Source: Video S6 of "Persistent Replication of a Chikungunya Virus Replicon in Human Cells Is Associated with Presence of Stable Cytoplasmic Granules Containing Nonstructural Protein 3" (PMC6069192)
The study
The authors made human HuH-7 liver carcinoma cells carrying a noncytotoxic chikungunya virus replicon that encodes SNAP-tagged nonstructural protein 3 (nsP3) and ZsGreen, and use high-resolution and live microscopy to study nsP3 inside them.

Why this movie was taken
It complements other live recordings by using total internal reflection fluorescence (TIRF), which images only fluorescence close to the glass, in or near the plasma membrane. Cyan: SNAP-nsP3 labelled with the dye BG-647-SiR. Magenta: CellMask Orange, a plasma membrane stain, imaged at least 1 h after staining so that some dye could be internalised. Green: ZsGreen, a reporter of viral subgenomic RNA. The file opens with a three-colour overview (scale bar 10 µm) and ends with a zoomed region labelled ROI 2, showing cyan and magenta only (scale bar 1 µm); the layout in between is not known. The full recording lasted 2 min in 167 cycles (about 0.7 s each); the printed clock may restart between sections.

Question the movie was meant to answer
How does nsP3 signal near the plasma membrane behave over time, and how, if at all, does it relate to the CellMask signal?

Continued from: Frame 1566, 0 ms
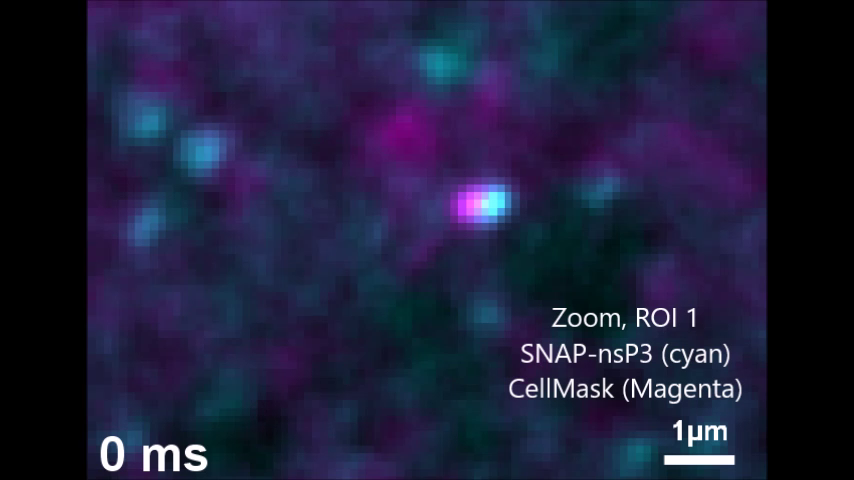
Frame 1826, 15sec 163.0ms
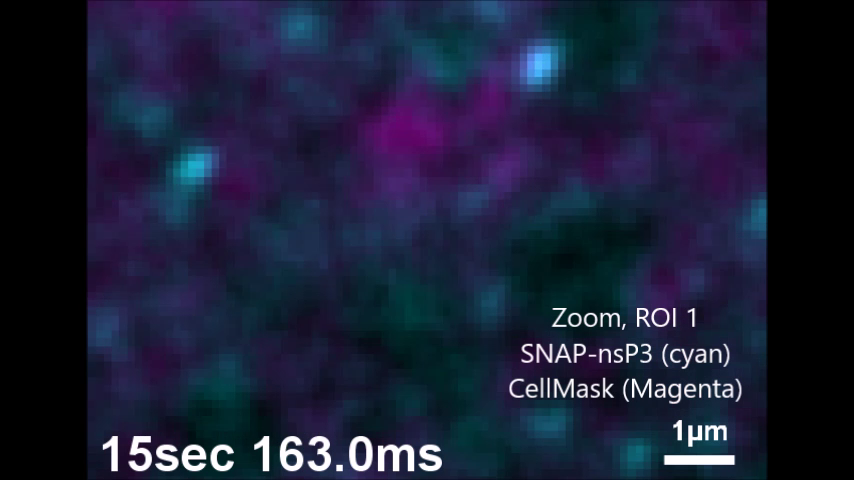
The cell carries nsP3 and CellMask-positive membrane together, and the magnified view shows how closely they keep company. The double-positive structure stays nearly in place for 2-3 s, travels about 3.3 µm by 5 s, pauses, reverses, and covers roughly 4.5 µm between 8 and 13 s, passing its starting region, before slowing. Its fastest steps reach about 2 µm/s in each direction, favouring microtubule motors, and shared travel through a reversal makes chance overlap very unlikely. This is probably nsP3 on, or attached to, an endosome. It nearly vanishes at 3.6 s, mid-run, probably blurred by speed or briefly out of the TIRF layer.

At 8 s the signals separate by about 0.6 µm along the path and nsP3 is stretched, then they overlap again. nsP3 leads during fast movement both outward and back, so sequential exposure of a moving vesicle explains this better than brief detachment. CellMask especially is weaker during the return, perhaps because the structure sits farther from the glass.

Such cargo is not universal: another bright nsP3 punctum appears briefly at about 5 s and again at 11-14 s without obvious CellMask, while the broader CellMask patch remains without distinct nsP3.

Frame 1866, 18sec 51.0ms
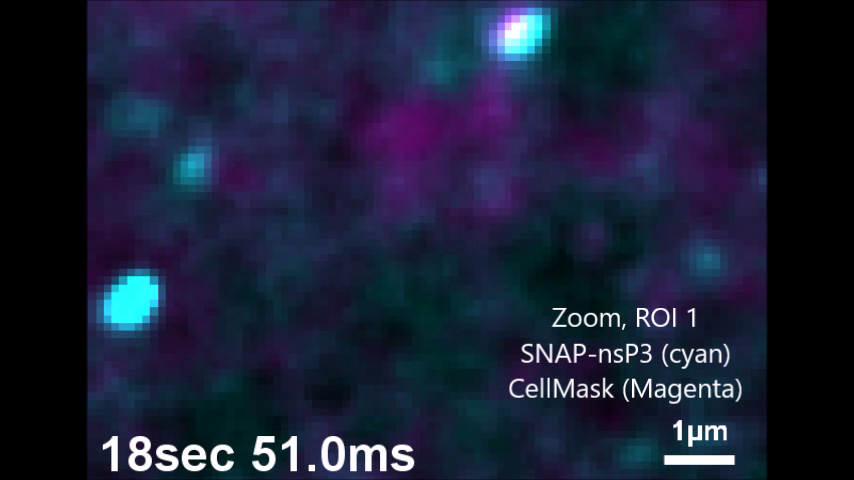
The cell slows its joint nsP3-CellMask carrier and seems to bring it closer to the glass. The double-positive structure creeps about 0.5 µm in 2.9 s, mostly before 17.5 s, roughly a fifth of its earlier speed, and both signals brighten strongly. A shared gain is what a single structure would show on sinking deeper into the TIRF layer, so this supports physical linkage.

The signals again sit about 0.15 µm apart while the structure barely moves, as they sat 0.2-0.3 µm apart during its earlier rests. Motion between exposures cannot easily explain a resting offset. Nor can a fixed channel misalignment, because CellMask lies on different sides of nsP3 at the different rests. nsP3 on one side of an endosome, or two docked structures that turn together, fits better.

On the other side of the region, a separate nsP3 punctum is faint at about 16 s, intense by 17 s, then shifts only slightly. It flashed near the same place at 11-14 s, so this is probably the same granule descending again from deeper cytoplasm, too fast for likely assembly. It shows no obvious CellMask, so dye-positive membrane still accompanies only some nsP3.

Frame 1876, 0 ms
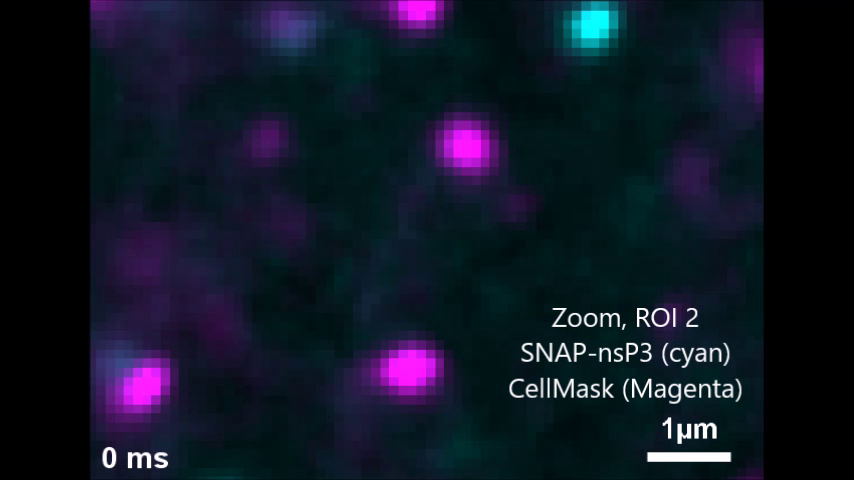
The cell here offers a test of the opposite case to ROI 1: internalised membrane that is abundant while nsP3 is scarce. The clock has restarted in another magnified region, in the upper cell, which matches the last 11 s or so of the two-minute recording, so the different structures reflect a new place and time, not a change in the cell. Four bright CellMask spots, probably endosomes near the basal surface, dominate, and three have no distinct nsP3. The one bright nsP3 punctum lies about 2 µm from the nearest of them, with no visible dye of its own, so each compartment can exist without the other.

Two possible associations stand out. One weak spot carries both signals; it is the bidirectional punctum tracked earlier, now at the head of its side branch. A faint nsP3 signal also flanks a bright endosome about 0.5 µm from its centre. That offset points roughly opposite to the one at the start of ROI 1, so a uniform channel misalignment cannot explain both, although this faint nsP3 may simply be a neighbour.

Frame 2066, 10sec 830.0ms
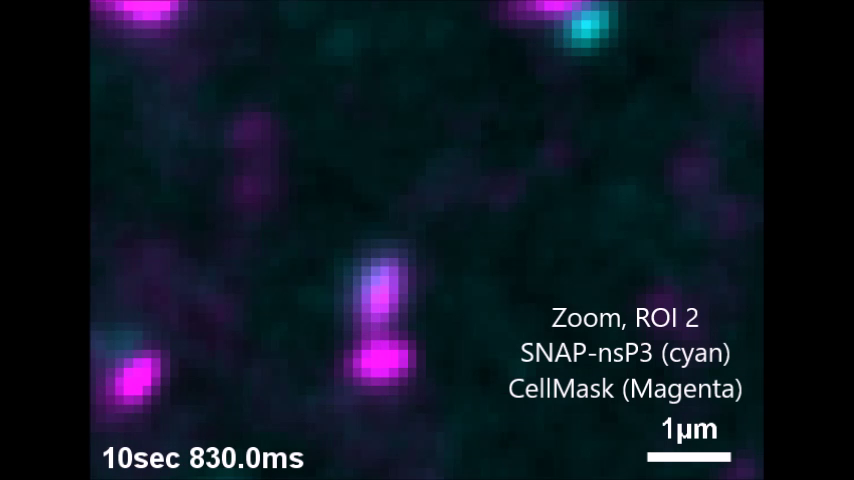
The cell carries a second nsP3-CellMask structure as one unit at high magnification, so the joint transport in ROI 1 was not a single oddity. The weak double-positive spot stays put for at least 1.4 s, then covers about 4 µm along a curve by about 8.7 s, averaging roughly 0.6 µm/s and brightening on the way, and stops. This is the last leg of the upper-cell track, its turn down the side branch, so the bidirectional punctum followed there carries internalised membrane on this run. Sustained shared travel supports nsP3 on or attached to an endosome, probably pulled along a microtubule.

It halts about 1 µm from a bright CellMask endosome. At 9.4 s, its CellMask extends ahead of nsP3 to that endosome; by 10.8 s, most overlaps nsP3 again, leaving a thin bridge. This could be a tubule, tethering or brief membrane exchange, but blurred neighbours could look alike, so fusion is not shown.

Another endosome, without distinct nsP3, travels about 1.6 µm until it abuts the bright, nearly stationary nsP3 punctum: a meeting so far, not attachment. The central CellMask spot shifts slightly and fades, probably leaving the TIRF layer.

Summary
These liver carcinoma cells hold nsP3 in at least two states while a replicon expresses ZsGreen, which stays essentially unchanged. Large nsP3 puncta, such as the upper-cell chain, keep nearly the same sites over 2 min (about 0.3 µm for the chain, up to about 1 µm elsewhere), probably tethered or hemmed in near the basal cortex. CellMask endosomes move and fade around them within seconds.

Small nsP3 puncta alternate dwells with runs. In the tracked replay, one covers about 8 µm by 41 s, waits about 17 s and returns along its line; another covers about 12 µm in 21 s during the second minute. Straight paths, reversals and speeds from about 0.5 to 2 µm/s favour microtubule motors, although no microtubules are labelled.

Some nsP3 travels with internalised membrane. The sections replay one recording, and the two magnified regions enlarge tracked structures from it. ROI 1 (about 27-46 s) shows a double-positive structure moving out and back, then slowing and brightening. ROI 2 (from about 1 min 48 s) shows the upper-cell track's last leg, about 4 µm, ending beside an endosome. A third double-positive structure moves nearly 4 µm beside the lower cluster between 1 min 23 s and 1 min 50 s.

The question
The movie answers this partly. nsP3 near the plasma membrane is heterogeneous: large puncta stay confined (0 to 1 min 59 s), while small ones show directed, intermittent movement. Most nsP3 is separate from CellMask, but roughly 15-25% of puncta lie within about half a micrometre of a CellMask spot, two to three times more than chance placement gives. Some contacts are transient. A minority moves jointly with CellMask, shown best by the reversal in ROI 1, the curved run in ROI 2 and the track beside the lower cluster. That supports nsP3 on, or attached to, internalised membrane. Other movers, such as the lower right-hand one, show little or no CellMask. The tracks and clips were selected, so they give no frequency, and nsP3 spots fade steadily, probably through bleaching, so late losses are not disassembly.

The movie does not show internalisation itself, replicase activity, or whether CellMask-negative movers carry unlabelled membrane. In other work, Semliki Forest virus replication complexes are internalised by a PI3-kinase- and actin-dependent route and then carried along microtubules [PMC8399458], whereas chikungunya complexes mostly stay at the plasma membrane [PMC7226951]. The carriers here need not be replicase.

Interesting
1. Mobility seems to depend on size: small puncta run and reverse, and one turns onto a side branch, while large ones stay. Large puncta may be tethered granules and small ones motor cargo. I am fairly confident of the contrast, but not of its cause. Label tubulin, apply nocodazole or dynein inhibitors, and compare G3BP, nsP1 and dsRNA in each class.

2. In ROI 1, nsP3 and CellMask stay about 0.15-0.3 µm apart even when nearly still, and the direction of the offset changes between rests, which a fixed channel misalignment would not do. nsP3 could occupy one side of an endosome, or a granule could be hitchhiking on it. Confidence is moderate, because sequential exposure still adds to the offset during runs. Use simultaneous two-camera imaging with bead registration, and correlative electron microscopy.

3. In ROI 2, CellMask bridges the nsP3 carrier and another endosome at 9.4-10.8 s on the clip's clock. This could be a tubule, tethering or membrane exchange. Confidence is low, since blurred neighbours look similar. Use faster super-resolution with Rab5, Rab7 or LAMP1 markers, and photoactivate dye in one partner to test for transfer.

